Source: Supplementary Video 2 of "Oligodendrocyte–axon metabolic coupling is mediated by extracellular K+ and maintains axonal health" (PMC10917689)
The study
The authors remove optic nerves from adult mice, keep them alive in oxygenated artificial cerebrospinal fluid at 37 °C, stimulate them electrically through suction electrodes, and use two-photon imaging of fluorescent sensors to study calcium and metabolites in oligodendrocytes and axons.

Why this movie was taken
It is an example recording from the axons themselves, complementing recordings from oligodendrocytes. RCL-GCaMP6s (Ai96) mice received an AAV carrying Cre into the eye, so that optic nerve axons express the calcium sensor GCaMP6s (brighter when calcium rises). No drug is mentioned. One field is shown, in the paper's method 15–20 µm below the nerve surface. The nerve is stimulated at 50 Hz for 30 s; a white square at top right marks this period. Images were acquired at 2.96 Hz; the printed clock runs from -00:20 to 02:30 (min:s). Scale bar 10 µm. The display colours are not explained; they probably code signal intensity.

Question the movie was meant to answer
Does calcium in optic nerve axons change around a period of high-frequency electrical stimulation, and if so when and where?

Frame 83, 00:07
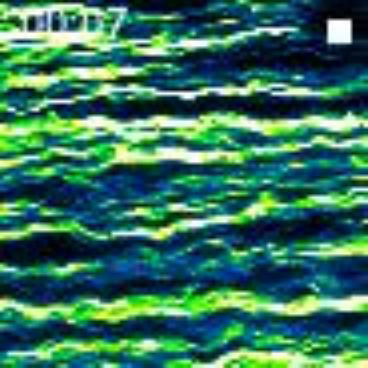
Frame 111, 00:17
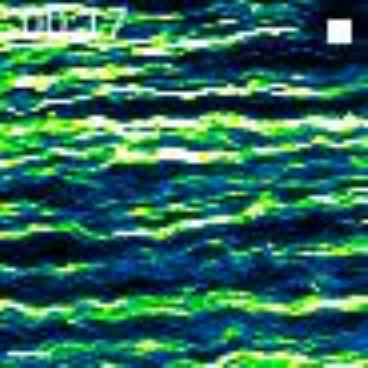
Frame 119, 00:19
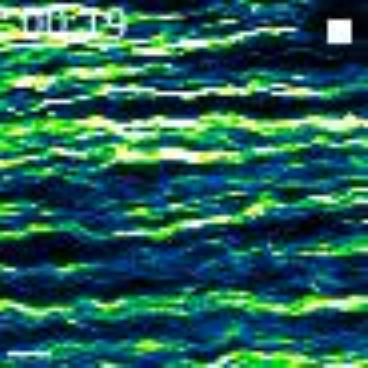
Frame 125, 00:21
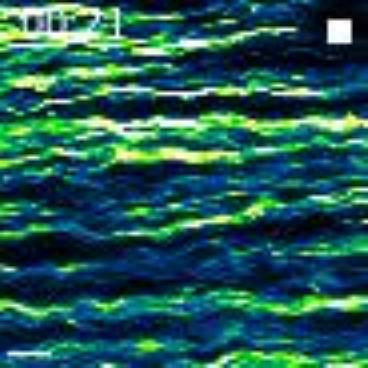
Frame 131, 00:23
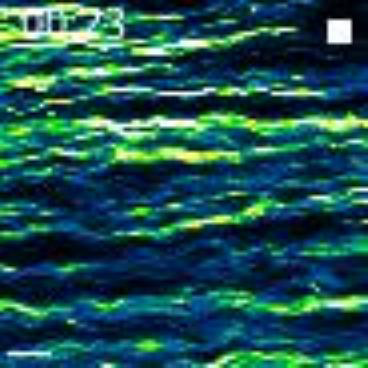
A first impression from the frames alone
Axonal calcium peaks about nine seconds into the train and then sags to about 55% of its peak while 50 Hz stimulation continues. Frames: GCaMP6s climbs to about 00:09, then falls smoothly and nearly levels off before 00:30, without fibres switching off abruptly and without a late second rise. When the train ends the fall steepens, so entry was still present during the sag. Known: in mouse optic nerve many small axons fail to sustain full spikes well below 50 Hz, attributed to sodium loading (PMC9937793, cited in the notes). Inference: the sag could be a calcium readout of weakening or failing spikes, or the axon could be adapting by calcium channel inactivation or stronger extrusion. These differ in meaning: failing transmission versus protective control of calcium. Acidification of the sensor is the main artefact to exclude.

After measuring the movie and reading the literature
Axon calcium sags while stimulation continues
During 30 seconds of rapid stimulation, calcium signal in optic nerve axons peaks after about nine seconds and then falls to a little over half before the stimulus ends; the source paper already plots this shape, and its cadmium data hint, without proving it, that calcium-channel entry wanes rather than that the axons simply stop firing.

No available test isolates the cause of this sag: there is no pH reference, no single-axon spike record and no second axon movie. What follows separates what is seen from what is inferred.

Seen: optic nerve axons light up within seconds of 50 Hz stimulation but do not stay bright. In the one axon movie, GCaMP6s peaks about nine seconds into the train and slides to 54-57% of its peak while stimulation continues. At least 95% of 1536 unclipped blocks lose a fifth or more. The fall slows, then steepens sharply at the end of the train, so calcium was still entering. Lateral drift, blur, repeated frames and clipping do not account for it; a small axial shift cannot be excluded, and the sag deepens down the field. Oligodendrocytes in the companion movie rise throughout their train, a weak control because the cell differs.

The finding is not new. Extended Data Fig. 3 plots the same sag in an example and in all four 50 Hz control averages, of eight or four mice. The passages I retrieved describe a frequency-dependent, cadmium-sensitive surge, scored as area under the curve, and do not discuss the sag.

Those plots bear on the cause. If weaker spikes made the sag, equal spike loss should give equal sag. In cadmium the compound action potential falls about as much as in control, yet 50 Hz calcium is nearly flat at 50 uM and still rising at 100 uM, four mice each. In barium, spike loss is at least as large but the sag looks smaller. Most spike loss comes before calcium peaks. Against this reading, some sag remains at 25 Hz in 50 uM cadmium, the error bands are wide, and the 50 Hz sag is slightly deeper than at lower frequencies, as spike loss would predict. The scored CAP peak also misses the smallest, most fragile axons.

Acidification may contribute, since fluorescence undershoots baseline afterwards; but the undershoot is similar in cadmium and is too small, by my arithmetic, to explain the whole sag.

Inferred: cadmium-sensitive entry wanes during the train, at about even odds. Channel inactivation, stronger extrusion and other calcium-triggered processes cannot be separated, because cadmium relieves them all, and a growing cadmium-insensitive entry could hide decay. Peripheral nodes hold a steady level in trains of up to 2 s; a study of prolonged trains cited there was not opened. A pH reference sensor, N- or L-type blockers and single-axon traces would decide. The observation is ordinary; the cadmium dissociation is the one lead.

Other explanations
1) Spike weakening or failure as the main cause: about 20%. For: CAP falls during the train; small-axon peaks are most frequency-sensitive (PMC9937793); the 50 Hz sag is slightly deeper (0.58) than at 25 Hz (0.66) or 10 Hz (0.64), the direction this rival predicts; sensor nonlinearity could amplify modest loss. Against: with Cd2+ similar CAP loss accompanies little or no 50 Hz sag; CAP drops early, calcium late; sag fraction varies much less than CAP loss across frequencies; in Ba2+ the CAP falls at least as far but the 50 Hz sag looks smaller, about 0.74 versus 0.55 (n = 4, the paper finds no AUC difference). Limit: only CAP peak 2 is scored, so failure in small axons is untested.
2) Stronger extrusion or mitochondrial uptake: about 18%. No direct test; not separable from channel inactivation with Cd2+.
3) Acidification dimming the sensor as main cause: about 8%, a partial share is quite likely. For: fluorescence undershoots baseline after the train in the movie and in ED Fig. 3c (about -19% dF/F by eye). Against: a similar undershoot occurs with Cd2+, where the 50 Hz sag is nearly absent; if the whole undershoot were multiplicative dimming present at train end, 0.58 would still correct only to about 0.77 (my arithmetic). Not decisive without a pH reference.
4) Focus shift, bleaching or display: about 4%; checks and the frequency and drug dependence speak against, while (a), (b) and (d) in the observation keep it open for part of the fall.

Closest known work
Nearest: PMC10917689 (source, opened): same preparation, sensor, train and sag; what is left is only an explanation of the sag and its variation within the field.
PMC9937793 (opened): mouse optic nerve CAP peaks weaken with frequency, small axons most; no axonal calcium in the passages read.
PMC6205974 (opened): same laboratory's optic nerve method; CAP falls with frequency; ATP, not calcium.
PMC5516017 (opened): calcium at nodes of peripheral axons in trains up to 2 s reaches a steady 'table top', read as influx balanced by extrusion; it says Zhang & David studied prolonged stimuli. That paper is the most likely place for a known sag and was not found or opened.
PMC4889576 (opened): N- and L-type channels carry calcium transients in peripheral axon shafts.
PMC12440785 (opened): nodal Na+ and Ca2+ flux in cortical axons, spike pairs.
Found, not opened: PMC7709543, PMC4525472 (presynaptic channel inactivation and use-dependence).

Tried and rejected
Display saturation or colour-table artefact: three brightness measures agree, 0.54-0.57. Lateral drift or blur: sub-pixel shift, no sharpness loss. Bright spots as focus standards: too variable, test failed. Oligodendrocyte movie as a control: different cell, keeps rising. Split-half reliability 0.99 is not independent evidence, because adjacent frames are smoothed. Source-figure files were not in the sandbox, so traces were read by eye. Searches on axonal pH and on train-induced calcium decline gave no closer paper.

